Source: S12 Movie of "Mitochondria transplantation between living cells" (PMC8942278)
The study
The authors use FluidFM, a hollow atomic force microscope cantilever with pressure control, to draw organelles out of single living cells and inject them into others, and then follow the recipient cells.

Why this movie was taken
It belongs to the experiments on transplants in primary cells. Mitochondria from HeLa donor cells, with the matrix labelled by su9-mCherry, were injected cell to cell into primary human keratinocytes (HEKa). The hosts' own mitochondria carry no label. Any drug treatment of the donors is not stated for this movie. Left: brightfield. Right: su9-mCherry signal from the transplant in a 'hot' colour map (black, red, yellow, white with rising intensity). Numbers beside cells in the first and last frames (n = 15, 7, 38) give how many mitochondria each initially received. The printed clock runs from 1.5 h to 15.5 h over 29 frames, so about 30 min apart if evenly spaced; its zero point is not stated. Scale bar 10 µm.

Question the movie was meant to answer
What happens to the transplanted mitochondrial label inside each host cell over many hours, and does its course depend on how many mitochondria the cell received?

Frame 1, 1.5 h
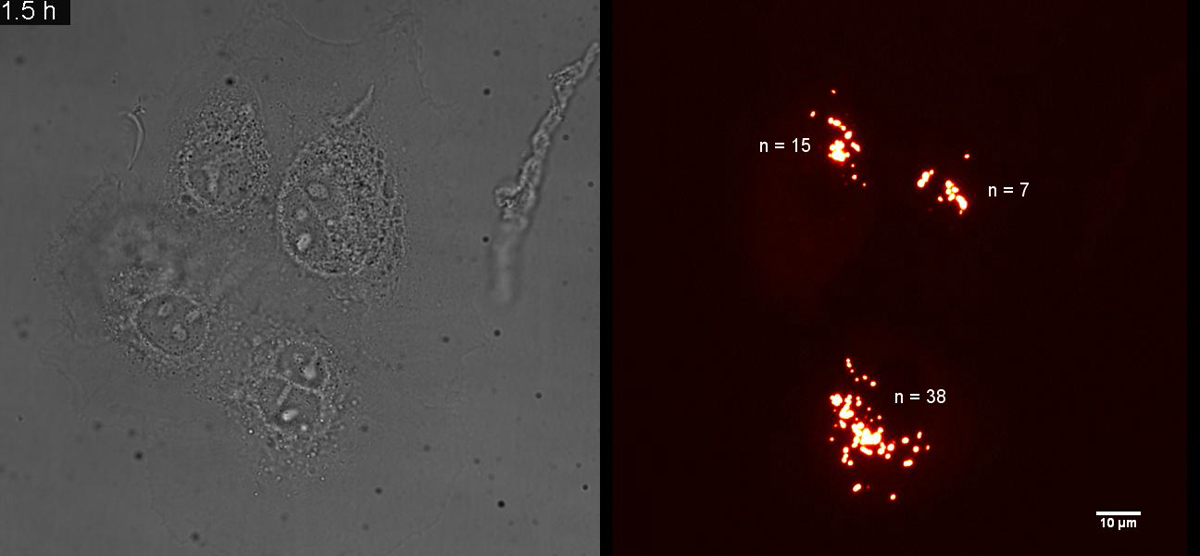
Five human keratinocytes share this field, and three have received HeLa mitochondria by injection. The host cell normally keeps its own mitochondria, unlabelled here, in a network that is constantly divided, fused and moved along microtubules, while damaged pieces are removed by mitophagy. Because su9-mCherry sits in the donor matrix, it can report the transplant's fate. Fusion with host mitochondria should spread and dilute it through tubules, whereas degradation should end in isolated puncta and loss. mCherry keeps fluorescing in lysosomes, where GFP is quenched (PMC6961211), so a lasting dot need not be a working mitochondrion. The three doses test whether the load changes the outcome.

At 1.5 h the donor mitochondria are still separate, compact bodies, round or short, some touching in clumps, with no labelled tubules. Fusion is therefore not evident yet. The rounding probably reflects fragmentation during extraction and injection. They scatter most widely in the n = 38 host, where a bright line separates two nuclear profiles; the n = 7 host also seems to hold two. The n = 7 host shows more spots than its count, perhaps because some organelles have divided since. A far fainter, even haze fills the n = 15 and n = 38 hosts, weaker over nuclear areas and barely detectable in n = 7. It probably reports su9-mCherry leaked, or carried over with donor cytosol, during transfer. The two unlabelled neighbours, one raised out of focus, hold no puncta. Saturation prevents judging label per mitochondrion.

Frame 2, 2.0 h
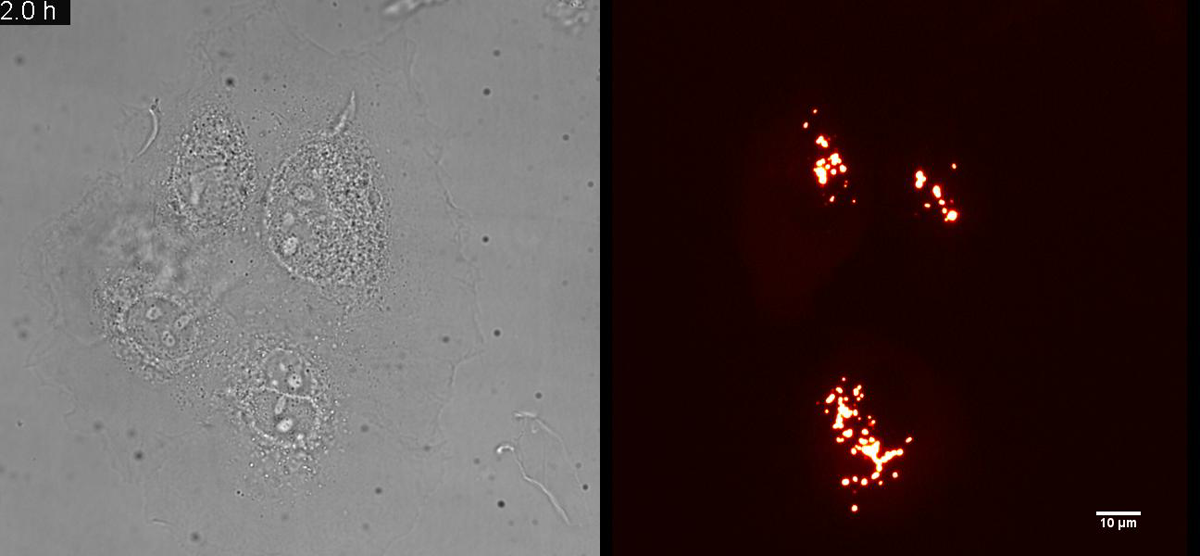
The three hosts are rearranging their donor mitochondria without yet dispersing or removing them. In the n = 15 cell the main clump has loosened into several separate bodies. In the n = 7 cell, neighbouring spots have regrouped into a short row, and its longest body now looks rounder. The n = 38 host shows the largest change, since donor organelles beside its nuclei now form a branched, nearly continuous cluster with a short arm.

All the cells share a small field shift, but the donor bodies also changed position relative to one another, so the cytoplasm is moving them, probably by microtubule motors plus passive crowding. The branched cluster could be early fusion among donor mitochondria, or simply bodies lying in contact. Saturation and the 30-minute gap leave both open. No fine, dimmer tubules have appeared, so spreading of the matrix label into the host network is still not evident. Substantial label remains at every dose, the fourth cell still has no puncta, and all hosts stay spread.

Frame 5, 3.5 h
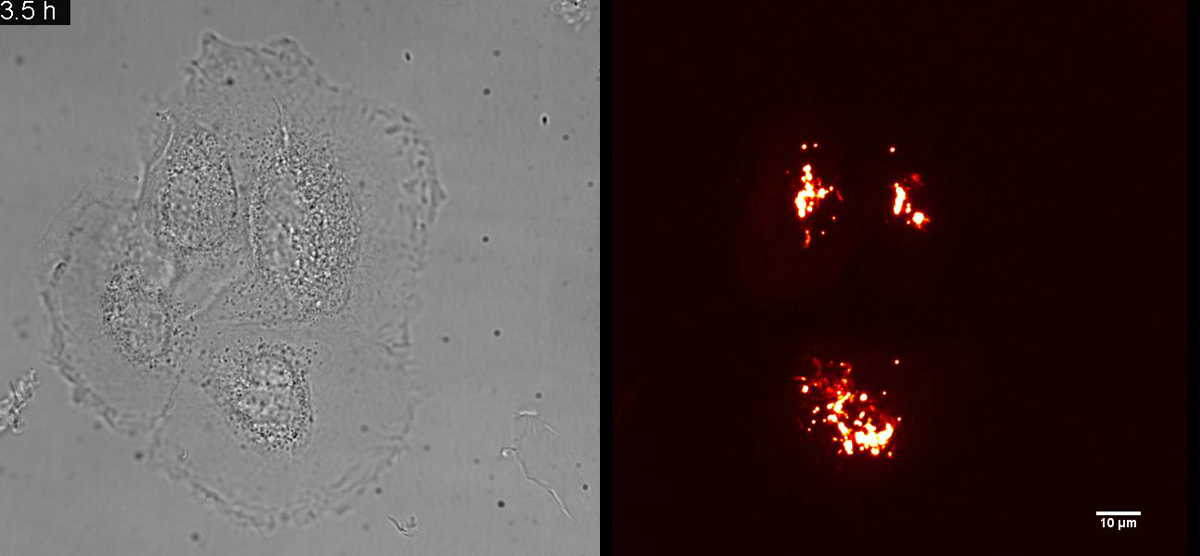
The hosts have probably begun fusing donor mitochondria with their own. Through 3.0 h the donor organelles mainly shuffle and clump as compact bodies, with at most faint traces beside them. By 3.5 h much dimmer su9-mCherry threads and patches lie next to them in all three hosts, most widely in the n = 38 cell, where a wispy mesh extends from one side of the cluster. The n = 15 and n = 7 cells show only short wisps.

This is what fusion predicts: once mitofusins and OPA1 join the membranes, concentrated matrix protein dilutes into unlabelled host tubules. Lysosomal breakdown should give isolated puncta, and leakage an even haze. The n = 15 and n = 38 cells do contain such a haze, but it was present from 1.5 h, has no threads and is already fading in n = 38, so the new threads are a separate event. Host mitochondria can import injected precursor protein from the cytosol (PMC8292824), which could add some label, but that should reach the whole network, whereas these threads start beside the donor bodies. A focus change could contribute, although the brightfield view had already shifted by 3.0 h. Onset thus looks similar across doses, although the higher load labels more network. Most label remains in saturated bodies, so fusion is partial, and the unlabelled neighbours remain without puncta.

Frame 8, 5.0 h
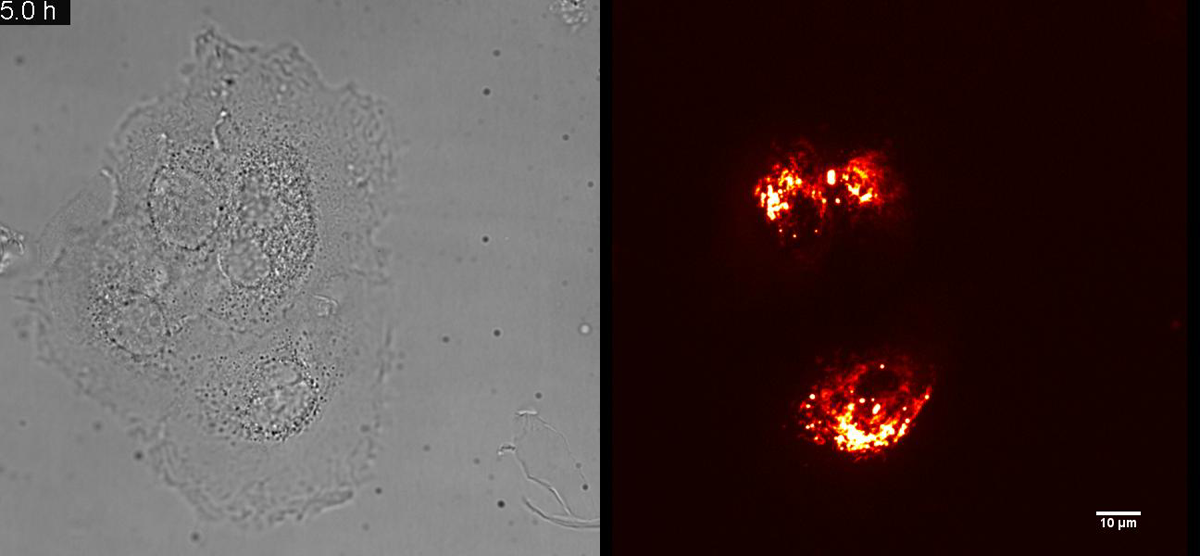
The host keratinocytes are now taking most of the donor matrix label into their own mitochondrial networks, strengthening the case for fusion. At 4.0 h the n = 7 and n = 38 cells extend dim su9-mCherry threads while the n = 15 cell changes little. By 4.5 h all three have a mesh around the clumps, and by 5.0 h the mesh partly encircles the nucleus in the n = 15 and n = 38 cells, leaving a dark nuclear area where host mitochondria would be excluded. Each new fusion probably lets matrix protein diffuse along connected tubules, while further fusion, fission and transport pass it on. In this study's U2OS movie with labelled host mitochondria, a single donor body likewise stays compact, then opens into the host network within about an hour.

Spreading takes about an hour at every dose, so even seven mitochondria suffice. The n = 7 cell gives up about two thirds of its saturated material between 4.5 and 5.0 h, while higher loads leave more. Some round puncta persist. A large body also appears between the n = 15 and n = 7 cells by 5.0 h where none lay at 4.5 h; it may have left the shrinking n = 7 clump, and it may be fusion-incompetent or already in a lysosome. The faint cytosolic haze thins in the n = 15 cell. The hosts' outer margin has partly retracted, but their nuclei stay distinct, with no sign of death.

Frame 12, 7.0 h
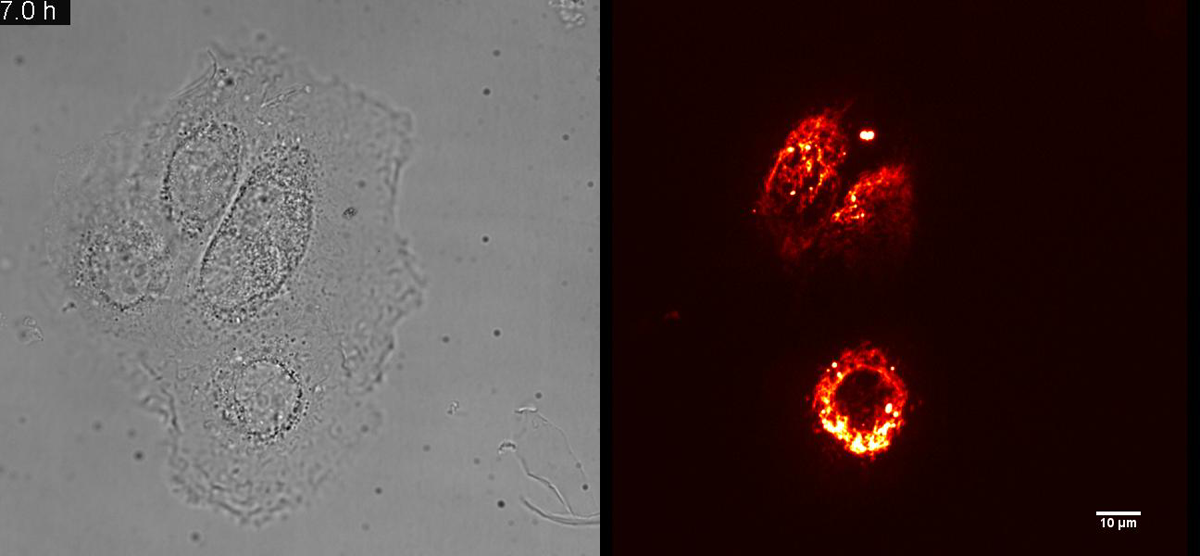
The hosts are now spreading donor matrix label through their mitochondrial networks, which fits continued fusion, fission and exchange. The n = 7 cell keeps almost no saturated clump by 6.0 h; the n = 15 cell follows by 6.5 to 7.0 h, its clumps giving way to fine threads over and around the nucleus. The n = 38 cell closes a ring around its nuclear region but keeps saturated patches on one side. Load therefore seems to set how much concentrated label lingers, not whether it spreads. That ring also became more compact, probably because the host drew its mitochondria inward as the cell changed shape. The faint cytosolic haze of the n = 15 cell is no longer distinct from about 6.0 h, so label that stayed outside mitochondria has probably been degraded or diluted.

The large body between the n = 15 and n = 7 cells appears as a doublet. It overlaps the n = 15 perinuclear network by 6.0 h, travels along it, then moves about 9 µm in the last half hour and ends outside it, undiluted. It may be fusion-incompetent or lysosomal. The upper hosts press along a straighter border, nuclei stay distinct, and the unlabelled neighbours show no clear label. A fine line still crosses the nuclear area inside the n = 38 ring at 6.0 h, so the paired profiles seen at 1.5 h are probably two tightly pressed nuclei or one cleft nucleus.

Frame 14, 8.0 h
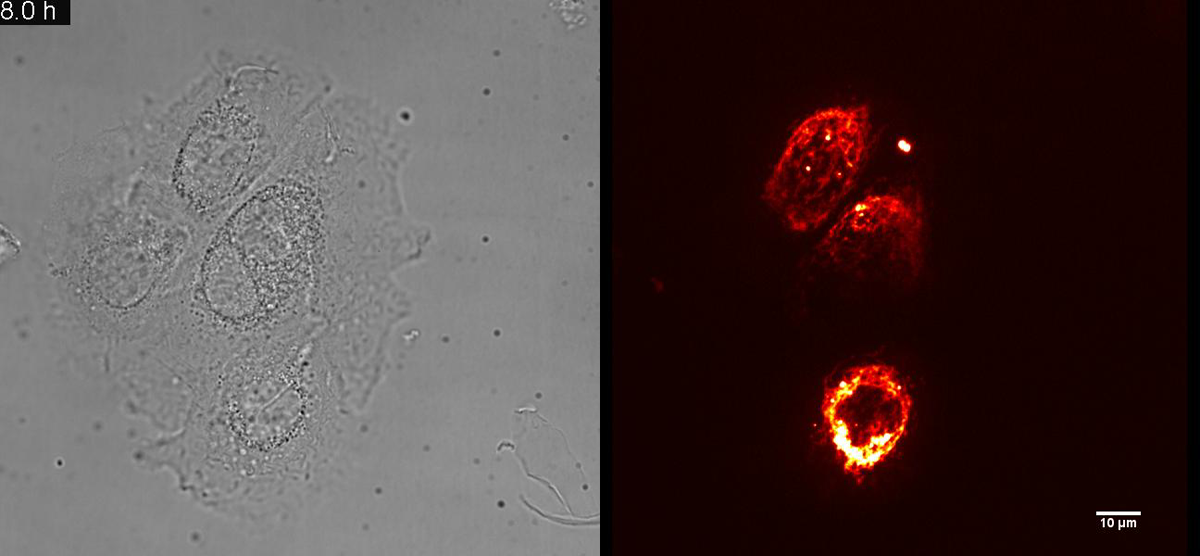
The hosts are now mainly evening out label already in their own networks. In the n = 15 cell, bright clumps become a finer, more uniform su9-mCherry mesh around and over the nucleus by 8.0 h, with about three puncta left. Continuing fusion and fission probably share the matrix protein among tubules. The n = 7 mesh stays uneven, strongest toward its n = 15 neighbour and fading across the cell, so label has probably not equilibrated there, though cell height and focus could contribute.

The n = 38 host keeps a tight perinuclear ring with one heavily labelled side. Its bright material looks more continuous, which may reflect crowding as the cell narrows rather than added label. The external doublet turns and moves several micrometres relative to the n = 15 network without diluting, so it is still not fusing.

A clear gap opens between the two upper networks as their nuclei separate. Brightfield now clearly resolves two nuclei in the n = 7 cell, and a straight line across the nuclear area of the n = 38 host, so both hosts have a divided nuclear outline.

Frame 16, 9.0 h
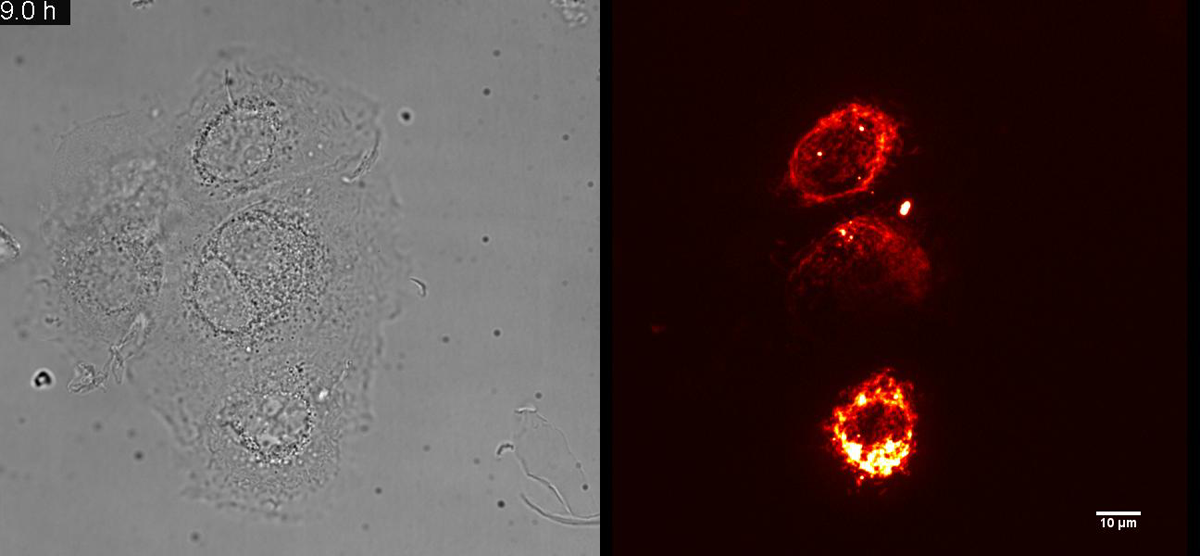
The hosts are now reorganising labelled networks more than taking up new donor material. In the n = 15 cell, su9-mCherry gathers into a continuous perinuclear rim, leaving a fainter mesh over the nucleus and only a few undiluted puncta. In the n = 7 cell, the mesh reaches further along both flanks of the nuclear pair but still fades on the far side, so matrix exchange remains incomplete, although cell height may contribute. The n = 38 ring turns beadier and its nuclear void narrows; that could reflect fragmentation or crowding as the cell thickens, and its heavily labelled side persists.

The n = 15/n = 7 border swings from steep to nearly level as the cells slide past each other. The doublet moves over 10 µm, mostly after 8.5 h, roughly following this border. Brightfield places it on the n = 7 side, so cell rearrangement probably carries much of its movement. Now closer to the n = 7 network, it stays compact and undiluted, still with no sign of fusion.

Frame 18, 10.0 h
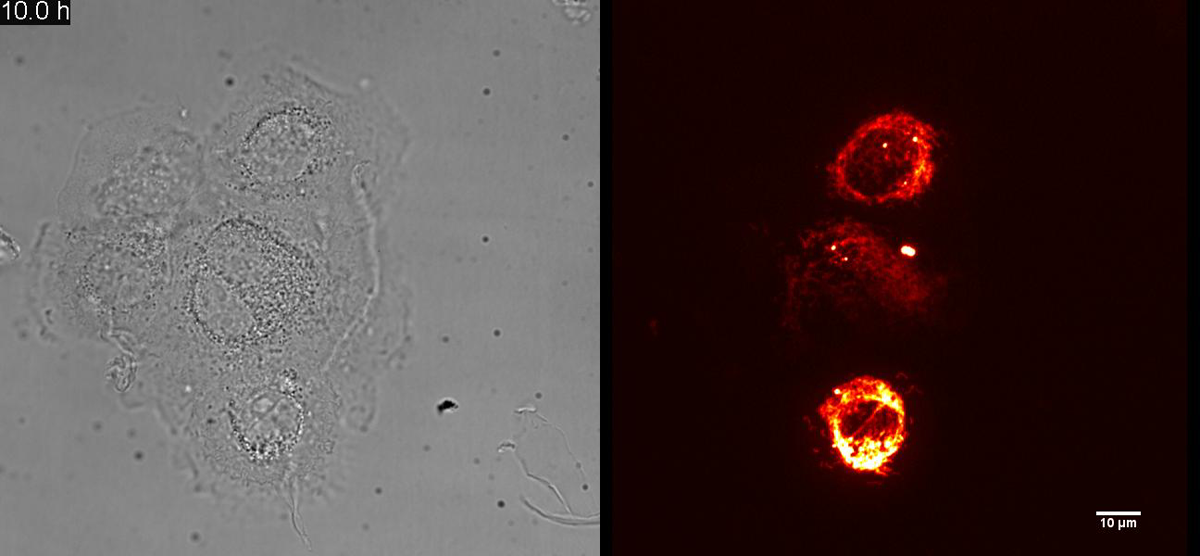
The hosts keep the donor label in their networks while the cells change position. The n = 15 cell carries its su9-mCherry network about 10 µm sideways with its nucleus. Its smooth rim loosens into a broader band with short outward threads, probably as mitochondria spread along microtubules; three puncta persist. The n = 7 cell extends dim threads along its far flank and keeps only a few small, undiluted puncta, consistent with continued mixing.

The n = 38 ring becomes more continuous and its nuclear void reopens, with a thin labelled strand across it. The strand runs parallel to the brightfield line that divides this nuclear area and about 1 µm from it, so it is probably a tubule lying in the cleft between the two nuclear profiles. The continuous ring weakens my suggestion of fragmentation and favours crowding. A thin trailing fibre suggests part of this cell's margin is retracting.

The doublet moves roughly 8 µm after 9.5 h to the edge of the relatively stationary n = 7 network. Inward transport could contribute, but it remains undiluted.

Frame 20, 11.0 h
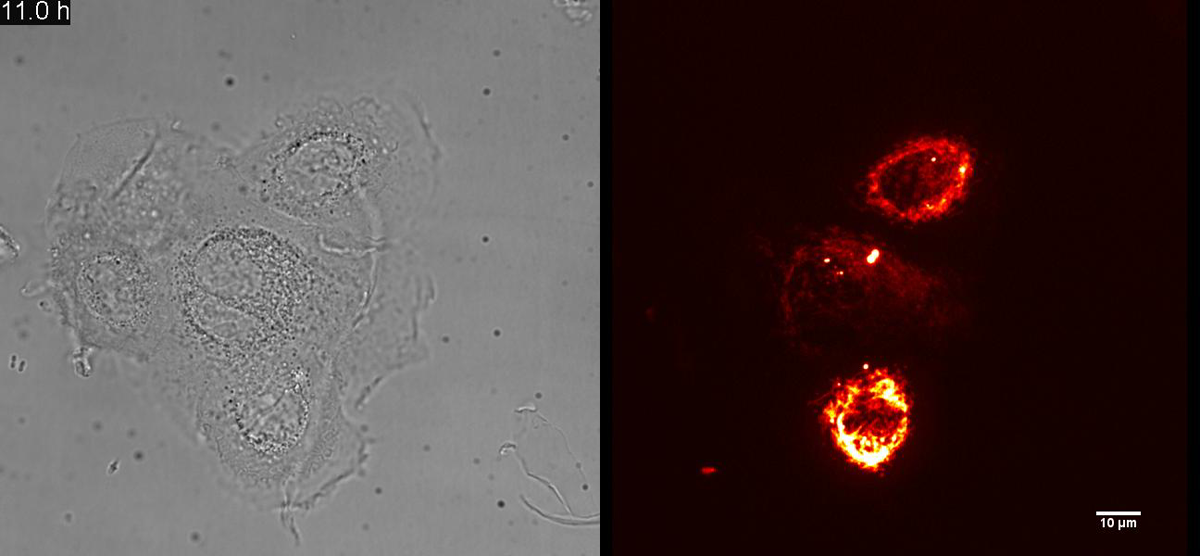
The n = 7 cell has probably drawn the undiluted doublet inward. Its nuclei hardly move, but the doublet travels about 7 µm by 10.5 h, then slows and turns beside the nuclear pair. Because it moves relative to the cell, cell rearrangement no longer explains it well. Dynein transport is likely if it is inside, as for late lysosomes and damaged mitochondria, though the doublet could still lie on top of the cell. It now overlaps the labelled network in projection and still shows no dilution; if it is inside, proximity is not what limits fusion, but if it is on the surface the two never meet. The same cell's far-flank threads sharpen into a thin arc around the nuclei, showing continued but uneven sharing of label.

The n = 15 cell slides another 10 µm at a steady pace, and its su9-mCherry rim elongates with the cell. The n = 38 ring loosens into coarse strands with gaps and outward threads as the cell broadens, which fits relief of crowding; one punctum now sits beyond it. Every dose keeps its label, and all nuclei stay distinct.

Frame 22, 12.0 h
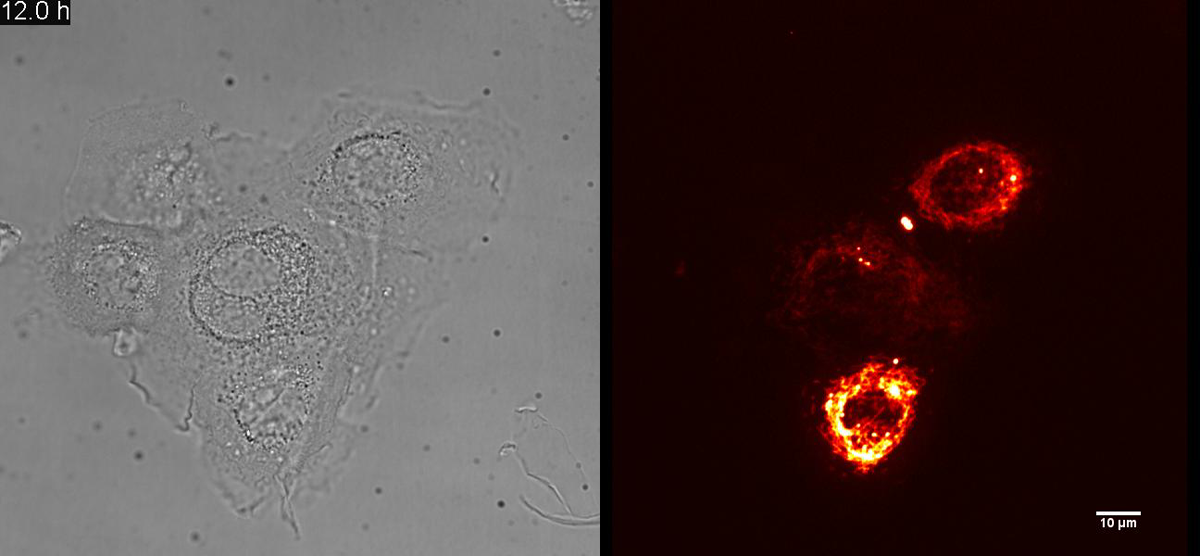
The doublet is no longer being drawn inward. It leaves the n = 7 network and travels about 11 µm, at a similar pace in both half hours, to the border beside the n = 15 network, while the n = 7 nuclei shift only about 2 µm. This weakens my dynein interpretation. As the n = 15 cell slides a further 11 to 12 µm and spreads a broad thin margin ahead, the doublet may be towed in that cell's overlapping rear; outward kinesin transport or attachment to the cell surface also fit. Its host is therefore uncertain, but it remains undiluted.

The n = 7 cell now holds a fainter, more evenly spread su9-mCherry mesh, its thin arc softening. The mesh covers about a fifth more area than at 11.0 h while its summed displayed signal hardly changes, so the fading is mostly dilution by spreading rather than loss of label. Three small puncta gather near its nuclei. The n = 15 cell shows more mesh over its nucleus and keeps two bright puncta. The n = 38 cell broadens its network and its saturated area shrinks but persists, so the dose difference in concentrated label remains.

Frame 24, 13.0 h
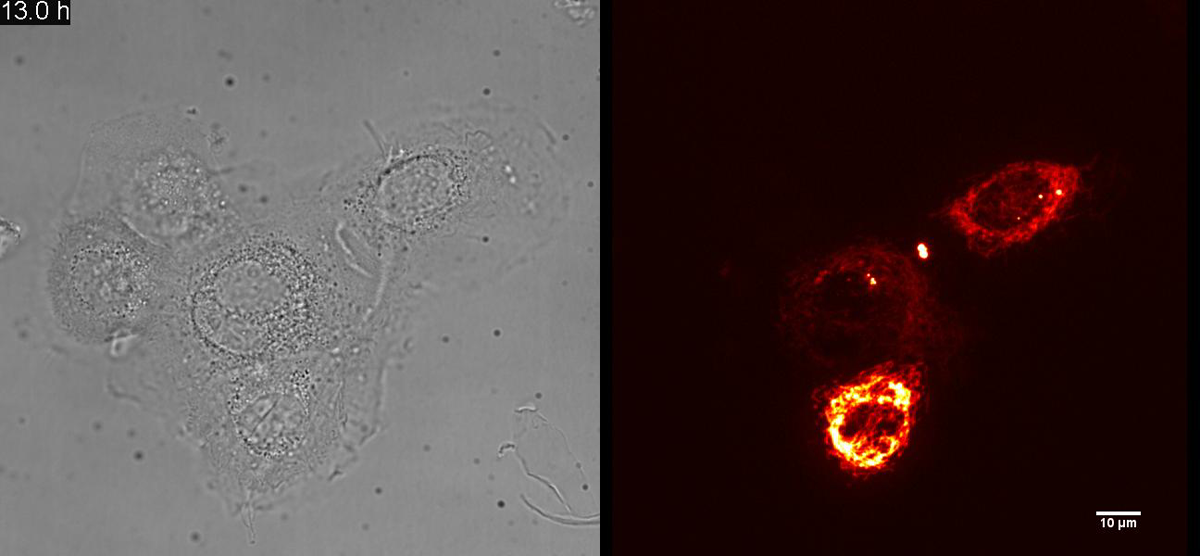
The n = 15 cell is migrating away and polarising. Its nucleus and su9-mCherry network move about 11 µm together at a fairly steady pace, and the network narrows into an ellipse with thin threads at both ends. Fold-like lines at its rear suggest tension against the n = 7 cell.

The doublet follows for about 7 µm during the first half hour, then nearly stops and rotates while the n = 15 cell keeps moving. That weakens steady towing by this cell; release from its rear or attachment on the n = 7 side is possible. It remains undiluted.

The n = 7 cell keeps its faint mesh and regroups its small puncta without evident spreading. The n = 38 cell shows more strands across its nuclear void, where brightfield shows lines over the nucleus; these could be mitochondria in nuclear grooves. Its edge punctum is no longer distinct, through either merging or overlap. Saturated patches persist only in its network, so dose still governs label concentration.

